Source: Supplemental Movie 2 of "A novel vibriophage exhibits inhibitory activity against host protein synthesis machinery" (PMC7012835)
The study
The authors isolated phage Seahorse from seawater near Thai shrimp farms. It infects a Vibrio parahaemolyticus strain (TM) that causes acute hepatopancreatic necrosis disease in shrimp. They describe the phage's structure, growth and genome, and use fluorescence microscopy of single bacteria to study what infection does inside the host.

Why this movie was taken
Most of the single-cell images came from fixed cells sampled at different times, so here a living infected cell was followed over time. Bacteria were infected in liquid (phage-to-cell ratio of 5 in the single-cell assay) and placed on an agarose pad. Green is SYTO 16, a DNA dye that enters live cells; it is a general DNA stain and does not by itself tell host from phage DNA. Single panel, no membrane colour, no printed clock or scale bar. Seven frames, one every 5 min, covering 30 min (taken as 0 to 30 min of infection).

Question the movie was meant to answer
Does the distribution or brightness of the stained DNA in a living cell change during infection, and if so, when and how?

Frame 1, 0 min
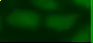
Vibrio parahaemolyticus normally keeps its two circular chromosomes folded into a nucleoid, with ribosome-rich cytoplasm around it. A tailed phage attaches to the cell surface and injects its linear genome. In other lytic infections, early phage proteins then redirect transcription and replication, and the host nucleoid may be compacted, displaced or degraded for nucleotides before new genomes are packaged and the cell lyses. This experiment asks whether Seahorse reorganises DNA in a living host, and when.

At the start, the DNA is still spread through the cell bodies. Two neighbouring SYTO 16-stained bodies are dim and fairly even, with a slightly stronger, broad middle that fades toward the edges and no compact focus. This fits an extended nucleoid not yet visibly remodelled, though the blur could hide small structures. Injected phage genomes would probably be invisible here, since each is tiny beside the host chromosomes and the dye cannot tell them apart. The dark gap between the two bodies suggests separate cells, perhaps recent sisters, but without a membrane stain, segregated nucleoids in one dividing cell remain possible. Parts of other stained cells at the margins are similarly diffuse. Nothing yet shows which cells are infected, so this frame serves as the baseline.

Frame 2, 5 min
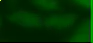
The host DNA has not been gathered into any compact structure by 5 min. In both central bodies the SYTO 16 signal stays broad and diffuse, but it is somewhat dimmer and occupies a narrower band than at the start. Marginal cells kept their brightness, so uniform bleaching is a poor explanation. A small shift in focus or cell position could dim and narrow these two bodies. Real loosening of the nucleoid, early host DNA breakdown or altered dye binding is possible, but one interval cannot separate these from a focus change.

If these cells are infected, they are probably in the early phase, when many lytic phages express takeover genes before making much new DNA. The absence of a brightening focus fits that, though it would equally fit an uninfected cell. The gap between the bodies is now fainter and narrower, which leaves open whether they are sisters or one dividing cell.

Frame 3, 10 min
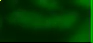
The stained DNA now runs without a break through what had looked like two bodies, so they are more likely one long, slightly curved cell whose two nucleoid masses were separated at mid-cell; my first preference for two separate cells now looks weaker. DNA spreading into the former gap could mean that the nucleoids are loosening as infection begins to disturb the host proteins that fold and segregate them, but two close sister cells blurred together by a focus change could look the same.

SYTO 16 signal has also recovered, most clearly toward one end of the cell, which argues against the 5 min dimming being the start of steady host DNA loss. Neighbouring cells brightened a little too, so some of the gain probably reflects focus or dye uptake. New phage DNA synthesis is possible by now, but the DNA remains diffuse, with no compact focus to mark a replication site.

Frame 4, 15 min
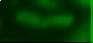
The stained DNA has drawn together into two brighter masses, one in each half of the long body, still joined across mid-cell by a dimmer, narrower bridge. The outer ends of the signal have pulled inward, shortening the stained length by about 15%, and each mass has a sharper edge. Both masses brightened while total signal did not rise, so the same DNA is probably packed into less space. Neighbouring cells changed less, which makes a general rise in staining an incomplete explanation, although better focus on this cell could explain part of the sharpening.

The bridge is no dimmer than the mid-cell signal was at 10 min. It stands out as a dip only because the masses on either side brightened more. The DNA that filled the gap at 10 min has therefore stayed, now in a sharper image, so that joining was probably not just blur, and one cell is again more likely than two touching sisters.

If the cell is infected, phage proteins could be compacting the host nucleoids. New phage DNA is not needed to explain the brighter masses, but SYTO 16 cannot exclude it. An ordinary dividing cell with two incompletely separated nucleoids could look similar. Both masses remain broad, without a single compact focus.

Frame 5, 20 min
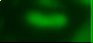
The DNA of this cell has collapsed toward mid-cell. The two masses have closed up into one continuous, curved body about 30% shorter than at 15 min, twice the fractional shortening of the previous interval, and the former bridge is now as bright as the rest. Both outer ends drew inward, and the clearer of the two vacated ends is now about as dim as the surroundings, so little stained DNA was left behind there. Neighbouring cells barely changed, so a general focus or staining shift is unlikely, although local tilt could shorten the outline.

Ordinary division should move nucleoids apart, so this merger weakens the dividing-cell explanation I allowed at 15 min and favours one cell over two sisters. It continues the joining across mid-cell first seen at 10 min. Probably phage products are disrupting nucleoid organisation, so that the DNA is drawn to the centre.

Total SYTO 16 signal also rose by roughly 30%. Tighter packing of the same DNA would raise local brightness but not the total, so phage genome replication, easier dye entry or better focus on this cell may have added to it. Without a membrane stain, shrinkage of the cell itself remains possible.

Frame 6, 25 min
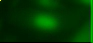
The cell's DNA has now collapsed into a single compact, oval mass near mid-cell. The stained body lost roughly 40% of its remaining length, but the distance it shortened was about the same as in the previous 5 min, so the collapse is continuing at a fairly steady rate. Both ends drew in while neighbouring cells barely changed. Because the mass sits near where the two halves met, loss of one of two sister cells is an unlikely explanation.

At the same time a faint haze has appeared along the cell's former length, including both ends that the DNA had just vacated. These were dimmer at 20 min, so the haze is newly arrived signal and not simply DNA left behind. It may be DNA fragments or RNA spread through the cytoplasm of a rod that is still long, which would argue against the whole cell having shrunk or tipped. Leakage through a weakened envelope is another possibility, since on one side the haze extends a little beyond the former outline. Slight defocus could add to it, but blurring alone would not easily brighten the ends this much.

Peak SYTO 16 brightness hardly rose, and the compact mass holds less total signal than the longer body did. About half of that loss is matched by the new dim signal around it, leaving a modest net fall. Probably phage products are condensing the nucleoid while some stained material is released or degraded; a central pool of replicating phage DNA is also possible. The haze does not establish lysis.

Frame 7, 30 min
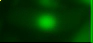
The cell's DNA has condensed further, into one nearly round and much brighter mass close to mid-cell. The SYTO 16-stained body shortened by about another fifth, more slowly than before and mostly from one end, while its width barely changed and its peak brightness rose by about a third. Neighbouring cells stayed the same, so this is not a general staining change.

The gain in brightness slightly outweighs the loss of area, and total signal recovered to about its 20 min level. Packing of existing DNA explains most of the brighter centre, and phage DNA synthesis balancing some host DNA loss could contribute. This weakens my 25 min suggestion of degradation as a continuing net loss; part of that drop may have been focus.

The haze along the cell's former length has persisted at about the same strength. If it marks cytoplasm, the rod is still long and has not tipped end-on or rounded up, although leaked dye-binding material could look similar. Rounding remains worth testing, because another phage, KVP40, turns V. parahaemolyticus rods into rounded cells, though over a much longer infection [PMC13340011].

The mass is still held together and the haze is not spreading, so lysis is not evident. Across the movie, DNA joined across mid-cell by 10 min, tightened by 15 min, merged by 20 min and then condensed into one mass. Phage takeover is the probable cause, but no uninfected control is shown.

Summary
A lytic phage injects its genome and reprograms its host. In other infections, phage proteins can compact or degrade the nucleoid while new genomes are made; the coliphage Tiny, for example, condenses host nucleoids within 20 to 40 min [PMC13340011]. Here the SYTO 16-stained DNA began as two dim, diffuse masses, probably nucleoids in one long cell, although two touching sisters remain possible. The dimming at 5 min may largely reflect focus. By 10 min stained DNA bridged the gap, and the bridge stayed from then on. By 15 min the two masses were brighter and tighter, by 20 min they had merged at mid-cell, leaving the cell ends nearly dark, by 25 min they formed one compact oval, and by 30 min a nearly round, much brighter mass. A faint haze returned along the cell's former length at 25 min. The visible parts of neighbouring cells changed far less, so a general staining shift is unlikely. Phage products probably drove the collapse by disturbing the processes that keep the nucleoid extended. The mass was still held together at 30 min, so lysis was not evident.

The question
Yes, both distribution and brightness changed, so the movie partly answers the question. DNA was extended at 0 to 10 min, joined across mid-cell from 10 min, tightened by 15 min, merged by 20 min and formed one central mass at 25 and 30 min. The main collapse falls between 10 and 25 min, fastest from 15 to 25 min at a fairly steady rate. Concentration of existing DNA explains most of the brightening. Total signal ended about a third above the start, but neighbours also gained roughly 10 to 20% and focus varied, so a real gain in DNA is not established. How it happens is unresolved: SYTO 16 cannot separate condensed host DNA from phage DNA, and tilting or cell shrinkage could contribute. This is one cell, without a membrane marker, an infection marker or an uninfected control, so phage causation is probable but not shown.

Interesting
1. DNA from both halves converged on mid-cell, the reverse of chromosome segregation. In *E. coli*, chloramphenicol compacts nucleoids and can fuse those lying close together, while well-separated ones typically do not fuse [PMC12187137]. The early bridge here fits that pattern, so Seahorse might block host protein synthesis. The convergence is fairly clear; the mechanism is a guess. Compare uninfected, chloramphenicol-treated and infected cells, measure nascent protein synthesis, and express candidate phage genes singly.

2. The cell ends went nearly dark at 20 min, then regained a faint haze at 25 min that persisted at 30 min. Its late arrival means it is not simply DNA left behind. It could be DNA fragments or RNA released into the cytoplasm of an intact rod, which would argue against tipping or shrinkage. The reappearance is fairly clear; its identity is uncertain, because leakage or some defocus could look similar. Membrane dye, a dye that enters only permeable cells, phase contrast and z-stacks would test this.

3. Total signal rose mainly by 20 min, during the merger, and showed no lasting gain afterwards while the mass kept condensing. Phage synthesis might contribute to the rise, with later synthesis small or balanced by host DNA loss. Confidence is low. Sequence-specific FISH or qPCR of host and phage DNA over time would separate these.

